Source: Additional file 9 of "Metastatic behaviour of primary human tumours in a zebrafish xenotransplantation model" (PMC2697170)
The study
The authors label small pieces of human gastrointestinal tumours, tumour-free tissue from the same patients, or cultured cells with a fluorescent dye, implant them in zebrafish embryos 2 days after fertilisation, and follow the labelled cells in the live, transparent fish.

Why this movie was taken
To watch labelled human cells in a living host. A fragment of a human pancreatic cancer was stained with CM-DiI (a red dye that marks the implanted cells) and pushed into the yolk; the live fish was filmed 1 day later, at 3 days old. Single panel. The first frame shows fluorescence on a dark background; the last also shows a faint transmitted-light view of the fish. The caption says that the field includes the caudal vein and an intersegmental vessel, but neither is labelled. The movie is described as real-time; frame interval, scale, fish line and which patient's tumour are not stated. A blue patch at the lower right is not explained.

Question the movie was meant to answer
Where are the dye-labelled cells in the host at this stage, and does each one change position during the film?

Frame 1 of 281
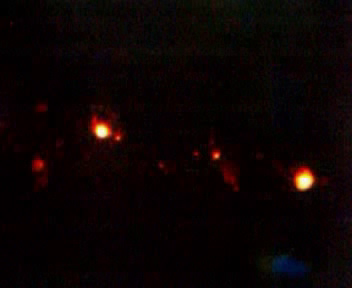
The system is a 3-day-old zebrafish larva hosting cells from a human pancreatic cancer, implanted in its yolk a day earlier. At this age the heart drives blood tailward through the dorsal aorta, up and down the intersegmental vessels between the muscle blocks, and back toward the heart through the caudal vein. Adaptive immunity is not yet mature, so human cells are not rejected by T cells, although macrophages can already engulf them. CM-DiI sits in the membranes of the implanted cells; it marks origin, not viability, and debris or a macrophage that has eaten a labelled cell can also carry it.

The film asks whether labelled cells that have left the yolk are lodged, crawling or carried by blood, which would show as staying put, slow displacement or rapid transit.

Here the label is already dispersed: two intensely labelled, rounded bodies lie far apart, probably single cells or tight clumps, with smaller, dimmer spots scattered between and beyond them. The dim signals could be out-of-focus cells, fragments or weakly labelled cells. Together they form a loose band, which would suit a vessel such as the caudal vein, but no vessel wall is visible, so neither their place inside a vessel nor any movement can be judged yet.

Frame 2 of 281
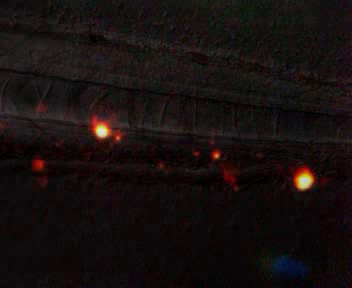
The labelled human cells hold their positions over this interval, while the transmitted-light view, now mixed in, gives them an anatomical address. The host's notochord runs lengthwise as a clear rod, its cross-lines probably boundaries between the swollen vacuolated cells that stiffen it. Most of the label lies just beneath, in the strip where the dorsal aorta and caudal vein run at this age. One intense body sits at the notochord's lower edge, near the expected level of the aorta and the roots of the intersegmental vessels; the other lies further ventrally, at about the level of the vein. A dim spot overlies the notochord and could be in an intersegmental vessel, which passes alongside it.

This strengthens the case for a vascular route, but vessel walls are not clear enough to separate cells inside from cells just outside. Neither intense body is swept along, which suggests lodging, although one interval of unstated length cannot exclude slow crawling.

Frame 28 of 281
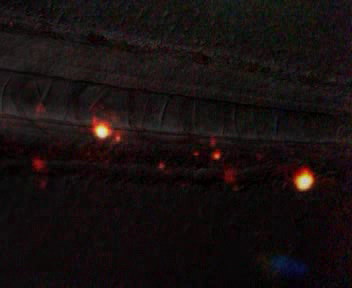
The label stays where it was: both intense bodies and the small, weaker spots between them keep their arrangement. The dim patches vary slightly in brightness and outline, but no more than flicker between neighbouring frames, so I would not read this as shape change or blebbing.

No labelled object passes through the strip where the aorta and vein should run. If the film is truly real-time, these frames probably span about a second, long enough for flowing blood to carry a free cell well along a vessel. The label is therefore held: whole cells could be wedged in narrow vessels, stuck to endothelium or already outside the vessel, and some of it could be inside resident macrophages. Crawling remains open, because tumour cells typically move only around a micrometre per minute or less. The transmitted-light view is a still picture laid under the fluorescence, with no motion along the vessel strip, so it places the cells but cannot show whether blood is flowing past them or whether the tissue moves.

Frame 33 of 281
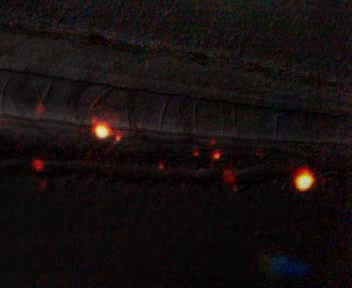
The labelled material stays put, with no visible change over these five frames. Both intense bodies and the weaker spots along the vessel strip keep their places relative to one another, and the small spot beside the body at the notochord's lower edge keeps its spacing from it. Slight sharpening or dimming of the faint spots is within the flicker between frames, so it says nothing about cell shape or dye loss.

The faint spots recur at the same sites, so they are probably real deposits of CM-DiI rather than noise or labelled cells caught in passing. Their small size would suit fragments shed by implanted cells, or dye taken up by host macrophages or endothelium, as well as whole cells lying out of focus. Such a short interval adds little about crawling.

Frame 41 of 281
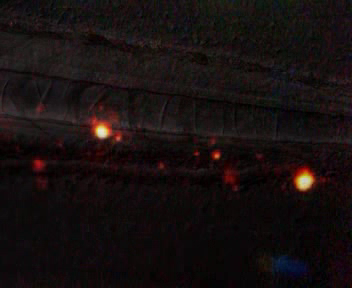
The labelled cells and smaller deposits stay where they were: both intense bodies and the recurrent weak spots keep their arrangement, and no label travels along the vessel strip. Whatever holds the two large bodies, whether wedging, adhesion or surrounding tissue, does not give way during this interval.

A few very faint patches become easier to see in the vessel strip and over the notochord just dorsal to the upper intense body. They emerge together with a general change in image texture, so they are better read as weak signal rendered differently than as cells arriving or a protrusion extending. The dorsal haze was already partly present and could be an out-of-focus deposit, including one in an intersegmental vessel, or scattered light from the body itself. Since the view of the host tissue is a still, only the label itself reports motion: the two bodies creep ventrally together by a very small amount, which suits slight drift of the fish rather than independent cell movement. Slow crawling remains untested.

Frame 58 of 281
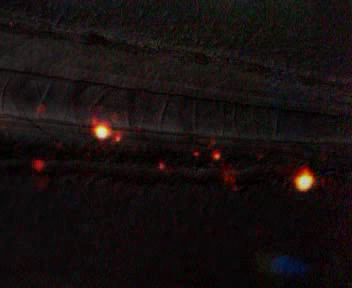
The labelled cells remain held in place: both intense bodies and the recurrent weaker deposits keep their positions against the notochord's cross-lines, and no label travels along the vessel strip. Neither large body visibly rocks back and forth. A cell loosely tethered in an artery would probably be nudged by each heartbeat, so this leans toward firm wedging or a position outside the pulsing lumen, although small movements could be lost at this resolution and flow itself is not visible.

The haze dorsal to the upper body does not extend, which further weakens the idea of a growing protrusion. The lower body also carries a dim cap on its dorsal side, so part of both halos may be optical rather than cell processes. A small ventral deposit looks brighter and a diffuse patch more ragged at the end, but neither moves, and both changes are too slight to indicate arrival or fragmentation. Slow crawling remains unresolved.

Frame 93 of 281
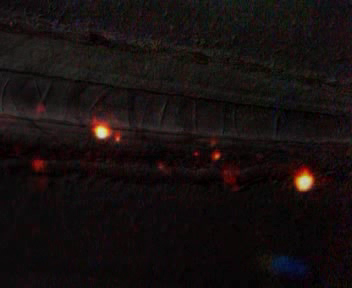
Labelled material flashes past the dorsal edge of the notochord, the first sign in this film that some label is not fixed. A distinct spot appears there dorsal to the upper intense body, disappears, and a moment later a faint elongated streak and then a compact spot show further tailward along the same edge, before all are gone. The two spots stand clearly above the background flicker, although the streak between them barely does. Each lasts about five frames, which seems to be a single camera exposure held on screen, so none can be followed. They could be two objects or one carried tailward. If one, it covers about four notochord depths in roughly half a second at real-time playback, some hundreds of micrometres per second, which only blood flow could explain. Cells or fragments glimpsed where intersegmental vessels cross that level would also fit, but no vessel is visible and brief image artefacts cannot be fully excluded.

In the strip ventral to the notochord nothing travels: both intense bodies, the upper one's small neighbour and the recurrent weak deposits stay put. The small ventral deposit that had looked brighter is weak again and the ragged patch is smoother, both in place, so neither change was arrival or fragmentation. Crawling is still untested on this timescale.

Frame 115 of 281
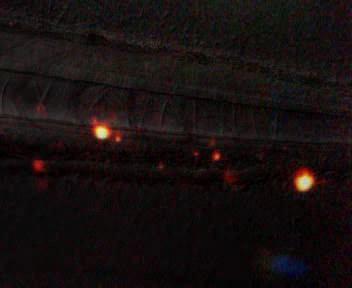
The label remains stationary: both intense bodies, the small neighbour beside the upper one and the recurrent weak deposits keep their arrangement, and no label travels along the vessel strip or the dorsal edge of the notochord. The steady spacing between the upper body and its neighbour means neither shifts visibly relative to the other, but it cannot tell whether they are two cells, a cell and a shed fragment, or parts of one host cell carrying dye.

The dorsal haze of the upper body looks knobbly at the end, but similar bumps come and go in place throughout, so this is not blebbing or a growing protrusion. The ragged ventral patch shrinks only within its usual flicker.

Because the view of the tissue is a still, neither flow nor pulse can be seen at these sites, so the stillness could reflect firm hold in a perfused vessel, a stagnant vessel or a position outside it. Slow crawling remains untested.

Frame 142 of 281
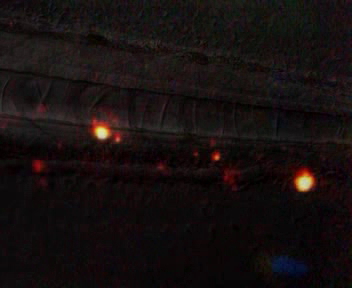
The labelled cells remain held where they were: both intense bodies, the small neighbour beside the upper one and the recurrent weak deposits keep their places against the notochord's cross-lines, and nothing labelled travels along the vessel strip. The dorsal haze and the ragged ventral patch change texture only in place. A very faint patch at the notochord's ventral edge, at the tissue's margin in this view, is visible at the end, but it has no track and is too weak to count as an arriving cell.

The stillness argues again against free circulation, but not for inert cells. CM-DiI is so intense in the two large bodies that their centres appear saturated, so small membrane movements or dye rearrangements inside them would be hidden. Lodged tumour cells and macrophages carrying dye therefore remain equally possible, and slow crawling is still untested.

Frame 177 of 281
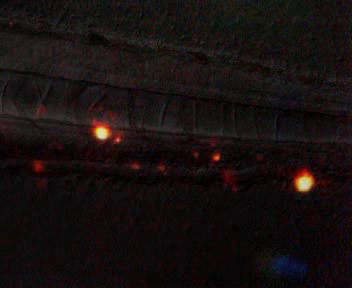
A small labelled object now moves along the ventral part of the vessel strip, the first in this film that can be followed from image to image. The faint mid-strip deposit first brightens on its ventral, slightly tailward side; a second spot then separates on the headward side and moves away at a fairly steady pace while the deposit stays put. The notochord tapers in the opposite direction, so the object probably travels headward, as blood does in the caudal vein.

The order suits an object that slid past the deposit or came into focus there. Detachment from the deposit is possible, but the deposit is no weaker afterwards, and no clear approach is visible. If the film is real-time, this shift, under one notochord depth in about half a second, is far too fast for crawling. Slow carriage by blood or rolling along endothelium fits better, and a fully stagnant vein now looks less likely.

Both intense bodies and the other recurrent deposits hold their places, so only part of the label is mobile.

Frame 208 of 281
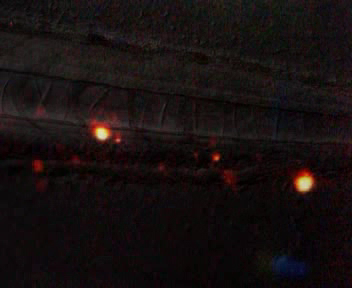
The mobile labelled object keeps travelling, probably headward, through the ventral part of the vessel strip, covering rather more than one notochord depth while both intense bodies and the recurrent deposits stay put. Its advance is uneven: it dips ventrally, spreads and nearly fades midway, then a weak spot reappears further along and slightly more dorsal, and barely advances at the end. The fading suggests a change of depth within a vessel, although it means I cannot be certain that the same object re-emerges.

At real-time playback this would take about a second. Assuming a notochord roughly 50 µm deep, that is tens of micrometres per second: far too fast for crawling, but slower than the hundreds typical of free venous flow in larvae. Intermittent rolling on endothelium or sluggish flow would therefore fit, and either supports a perfused caudal vein. The object's small, weak signal suits a fragment as well as a whole human cell. The deposit beside which it appeared persists, so that deposit was not simply swept away.

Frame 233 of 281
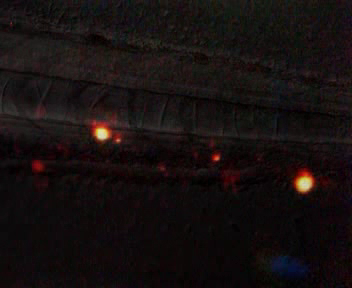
The mobile labelled object slows and grows fainter, drifting probably headward and dorsally, away from the ventral part of the vessel strip. It covers less than half a notochord depth, against more than one in the previous, similarly long interval, and ends as a diffuse smudge close to a weak deposit that has been in the dorsal half of the strip since the first frame, so its exact position is only approximate. Its slowing argues against free carriage in a brisk stream. Intermittent contact with endothelium, or entry into a slower side channel of the caudal venous network, would suit the oblique path. The fading probably reflects a change of depth, so I cannot say that it has arrested, nor whether it is a whole human cell or a fragment.

The mid-strip deposit beside which it first appeared briefly looks elongated, then compact again. That could be a second labelled fragment passing or rocking there, but no separate track follows. Both intense bodies and the upper body's small neighbour hold their places, so stationary and mobile label still coexist.

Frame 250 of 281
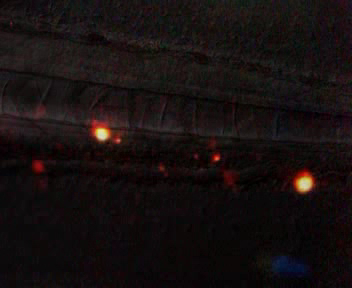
The mobile labelled object comes level with the weak fixed deposit in the dorsal half of the vessel strip and is then lost. For a moment the deposit looks brighter and has a faint patch beside it, which next shows slightly headward and ventral of it and then disappears. The object may have slipped past the deposit and left focus, although so weak a patch cannot be matched to it with certainty. What holds its place to the end is the deposit itself, present since the start, so this is not evidence that the traveller paused or arrested. A cell or fragment carried out of the focal plane in a side channel of the venous network would look the same.

Both intense bodies and the upper body's neighbour stay put. The mid-strip deposit repeatedly looks like two adjoining spots, then one, without either leaving, so a second fragment passing there is now less likely.

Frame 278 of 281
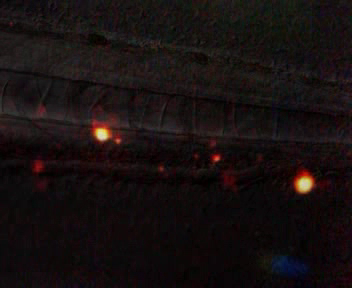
The two intense bodies and the recurrent weaker deposits stay put almost to the end of the film, keeping their arrangement. No moving object is seen in the vessel strip, so the traveller's fate is unknown. The weak deposit in the dorsal half of the strip, close to which it was last visible, is back to its earlier faintness and has not moved, so nothing shows that label was added there.

The mid-strip deposit is compact again without shedding a traveller. The upper body's dorsal haze looks broader and knobbly, but it did so earlier and receded, so no protrusion is growing. A very faint spot in the strip headward of the lower body is one of the recurrent deposits, seen since the first frame, and does not count as an arrival.

Most label is therefore held near the expected vessels, while one weak object moved at a speed suiting transport by blood. Whether the held bodies are living tumour cells inside vessels, or crawl over minutes, remains unresolved.

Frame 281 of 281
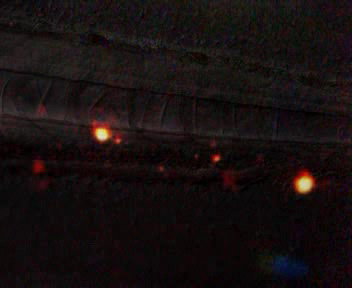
The labelled bodies and weaker deposits stay where they were as the film ends: both intense bodies, the upper one's small neighbour and the mid-strip deposit keep their arrangement, and no label moves through the vessel strip. The mobile object does not reappear. The dorsal haze of the upper body flickers only in place, and the very faint spot headward of the lower body persists without moving, as expected of a weak fixed deposit.

The film shows stationary label, not what holds it. These bodies could be human cells arrested in vessels, cells already outside them, or macrophages carrying dye. Only one weak object, a cell or fragment, could be followed as it changed place, at a speed suiting blood transport; the brief spots at the dorsal edge of the notochord may have been others passing faster. Settling the rest would need labelled endothelium and macrophages, a human-specific marker, and filming over minutes to hours.

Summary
A 3-day-old zebrafish larva carries CM-DiI label from a human pancreatic cancer implanted in its yolk a day earlier. By then label has dispersed to the tail, probably through the circulation. From frame 2, the transmitted-light view places most of it ventral to the notochord, where the dorsal aorta and caudal vein are expected. Two intense, rounded bodies and several weak deposits keep their arrangement throughout. From frame 72 to 89, brief spots appear at the dorsal edge of the notochord, each in apparently one camera exposure and in tailward order. From about frame 160, one weak object moves, probably headward, through the ventral vessel strip. It travels unevenly to frame 208, slows by 233 beside a weak fixed deposit and is lost by about 245. If playback is real-time, blood transport or rolling on endothelium fits better than crawling.

The fixed label creeps ventrally together, by just under a tenth of a notochord depth over the film, while the transmitted-light view does not move at all. That view is a still picture, so it cannot report blood flow; slight fish drift beneath it explains the shift.

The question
Partly answered. Frames 2 to 281 place label mainly in the strip ventral to the notochord: one intense body at the notochord's ventral edge, the other near the expected level of the caudal vein. A weak deposit overlying the notochord could be in an intersegmental vessel. No vessel wall is clear, so position inside or outside vessels is unresolved.

Both intense bodies and the recurrent deposits show no individual displacement, only the shared drift. One weak object changes position, in frames 160 to 233 and faintly to about 244; its fate is unknown. The brief dorsal spots may be further passing label, but cannot be tracked. The film cannot test crawling over minutes or prove that each spot is a human cell.

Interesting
1. The moving object advances unevenly, at tens of micrometres per second if the notochord is about 50 µm deep, well below peak caudal-vein velocities of about 0.9 to 1.4 mm/s reported at this age (PMC9251365). It could be rolling on endothelium, entering a slow side channel or changing depth. In the study's companion film (Additional file 10), a larger labelled cell passes through a caudal vein with labelled endothelium in the same direction, several times more slowly per frame. Movement is well supported here; its cause and identity are not. Fast confocal imaging with labelled endothelium and red blood cells would separate these, especially if repeated with blood flow reduced.

2. Label ranges from intense bodies to small, weak deposits. The small ones could be tumour-cell fragments, out-of-focus cells, or dye taken up by host cells; DiI can pass to host cells and persist in dead ones (PMC10353338). Variation in signal is clear; identity is open. A macrophage reporter with human-specific nuclear staining would test this, as would implanting killed, labelled cells.

3. The body at the notochord's ventral edge has a small neighbour and a persistent dorsal haze. It could have stopped near the root of an intersegmental vessel, where the lumen narrows, but one example is weak evidence. Mapping many cells against labelled vessels, with inert beads of similar size, would separate size trapping from adhesion.

